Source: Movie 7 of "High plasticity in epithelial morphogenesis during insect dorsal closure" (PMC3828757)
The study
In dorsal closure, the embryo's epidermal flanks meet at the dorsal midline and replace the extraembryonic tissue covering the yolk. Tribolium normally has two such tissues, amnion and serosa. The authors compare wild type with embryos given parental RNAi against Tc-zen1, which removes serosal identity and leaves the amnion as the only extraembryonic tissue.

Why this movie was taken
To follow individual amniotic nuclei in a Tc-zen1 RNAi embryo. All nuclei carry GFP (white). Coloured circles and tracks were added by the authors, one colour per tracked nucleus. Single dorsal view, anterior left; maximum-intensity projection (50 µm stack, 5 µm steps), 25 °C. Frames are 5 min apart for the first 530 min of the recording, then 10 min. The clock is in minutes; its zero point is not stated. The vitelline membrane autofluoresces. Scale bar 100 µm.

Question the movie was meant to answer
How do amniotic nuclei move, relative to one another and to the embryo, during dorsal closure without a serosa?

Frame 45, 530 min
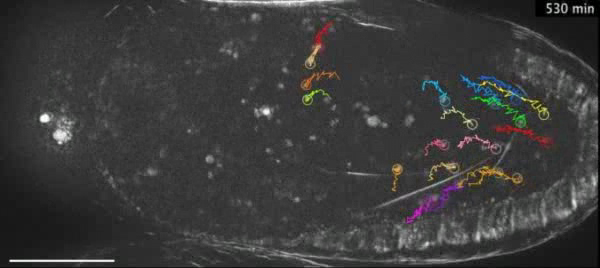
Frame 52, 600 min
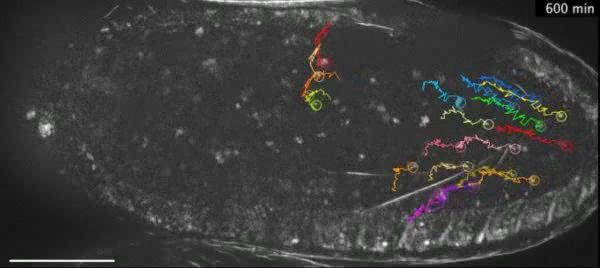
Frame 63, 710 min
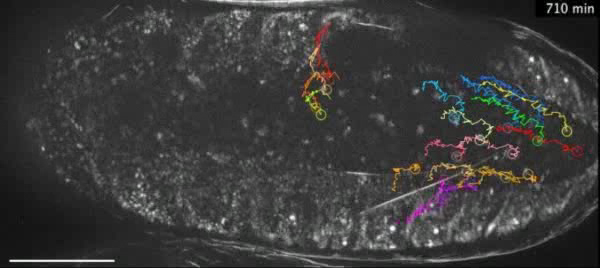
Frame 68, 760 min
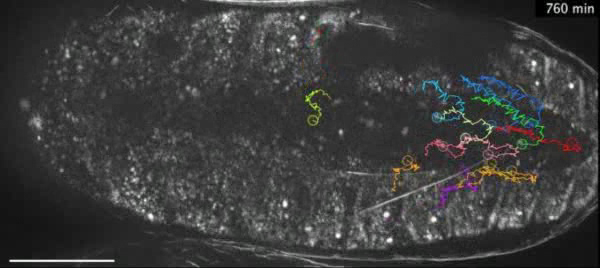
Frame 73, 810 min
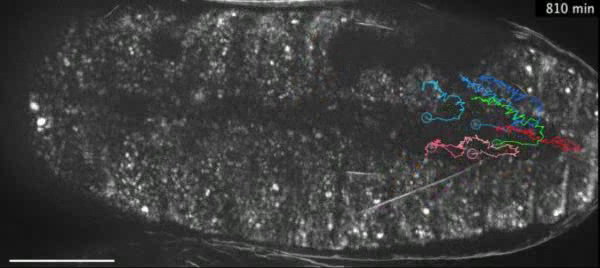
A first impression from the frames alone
Stepwise back-and-forth motion seems to stop when the amnion reverses, although the frame interval does not change. SEEN: frames are 10 min apart from 530 min on. Between 530 and about 700 min several posterior tracks (green, blue, red, orange) are still jagged with small reversals; after about 710-740 min the headward legs are long and nearly straight. INFERENCE: coarse sampling alone therefore does not explain the later smoothness. The sheet may switch from intermittent loading with recoil to steady movement, implying two different mechanical sources: a pulsed pull before, and contraction or recoil after. Pulsed amniotic behaviour is known in insects; a coordinated stop at reversal is not mentioned in the background.

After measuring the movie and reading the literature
Rhythmic embryo pulses end before smooth closure
In one beetle embryo lacking one of its two outer membranes, the back rocks to and fro in pulses, then the rocking dies away and the tissue moves smoothly headward; the source paper already describes this change of phase.

Limits first: this is one RNAi embryo, supported by one wild-type embryo. The test that would settle mechanism (fast filming with myosin and membrane markers, or cuts) cannot be run on these files.

The posterior amnion does stop rocking, and coarse sampling does not explain it. I followed nuclei in unlabelled Movie 6, which matches Movie 7 frame for frame. At 420-520 min the amnion lurches tailward every 10-15 min and partly slips back. In the 10-min data, 1 of 23 tracked nuclei is quiet (jitter below 1 px) at 540-700 min, 4 of 10 at 700-750, and 28 of 39 at 770-870. The regional residual falls from 3.15 to 0.68 and 0.50 px; thinning the earlier 5-min data to 10 min keeps 3.63 px, so the method could see the pulses.

Two corrections. The pulses are not the amnion's alone: mid-flank epidermis moves in step (r=-0.93) and quiets with it, 3 of 49 then 39 of 40 nuclei. And the stop is not at reversal: net position peaks near 630 min, pulses last to about 700, then slow headward drift, then one step of the whole dorsum at 750-760. Two different force sources would fit, but are untested.

Wild-type Movie 3, sampled every 5 min throughout, repeats the decay: upper flank 4 of 85, 31 of 107, then 95 of 96 quiet nuclei. The decay therefore does not require loss of the serosa.

Against my reading: lower posterior epidermis shows no fall along the A-P axis; amnion jitter is higher again at 880-1000 min (24 of 58 quiet), perhaps tracking error on nearly covered tissue; the posterior shell shifts 3-8 px, though other static features hold; pulses near a 10-min period would be invisible in this embryo; lateral Movie 5 shows no fall, because the body rotates.

The paper already reports this. Phase 1 waves give back-and-forth tracks in epidermis and amnion, phase 2 is smooth, and an anteriorward shift follows, also after Tc-zen1 RNAi. Figure 4 shows zigzags straightening. Figure 2G and Fig. S1F print these very tracks with a hooked arrow at the reversal. It calls such waves conserved and of unclear significance. Only numerical timing is left as new. The finding is real, but it is the paper's own phase change.

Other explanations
1. Coarser sampling hides the jitter: against, 10-min data alone and thinned 5-min data, WT without interval change. Pulses locking to a period near 10 min would alias to stillness and are not excluded in this embryo. About 4%.
2. Stage or egg drift makes the smooth leg: against, most static features hold within 1 px; for, the posterior shell shifts 3-8 px, so a small share of posterior motion could be shell motion. About 3%.
3. Amnion-only switch from pulsed loading to contraction or recoil (the reader's idea): against, mid-flank epidermis pulses in step (r=-0.93) and quiets too, and the 750-760 step moves the whole dorsum. Not excluded: the amnion could drive the pulses and drag the flank; nothing here measures force. About 10% as a contributor.
4. Hand-tracking artefact: the result is present in unlabelled Movie 6. About 1%.

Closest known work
Nearest: PMC3828757 (opened), the source: same embryo, same phase change. Left as new: only numerical timing (period, stop time, single 750-760 min step). Its discussion calls the waves widely conserved, 'although its significance is unclear' (Mahr 1960, Cobben 1968, Panfilio and Roth 2010; those not opened), and gives Oncopeltus the same three phases.
PMC4786423 (keyword search of text): Tribolium amnion/serosa withdrawal; no match for pulse, wave or rhythm.
PMC11274815 (keyword search of text): Tc-zen1 RNAi dilution series; only expression waves matched.
PMC4586499 (keyword search of text): perspective; only a reference matched.
PMC4656187 (abstract only): Drosophila amnioserosa cell-area fluctuations of 1.5-6 min; single-cell and faster than these tissue-wide pulses of about 14 min.

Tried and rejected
Ring-following of the authors' circles: noisy, several faint tracks lost; support only. Brightfield Movie 9 (1-2 min): twitches without a consistent period, and a jump in the clock from about 549 min to late stages (1015 min by frame 330), so it cannot test pulse cessation. Lateral Movie 5 (8 min): large body rotation after about 320 min swamps the signal; its residual does not fall there (amnion dy 1.07 to 1.78 px, flank dx 0.52 to 1.02). Step-by-step phase correlation on the shell suggested drift; direct matching to a reference did not, apart from the posterior shell.

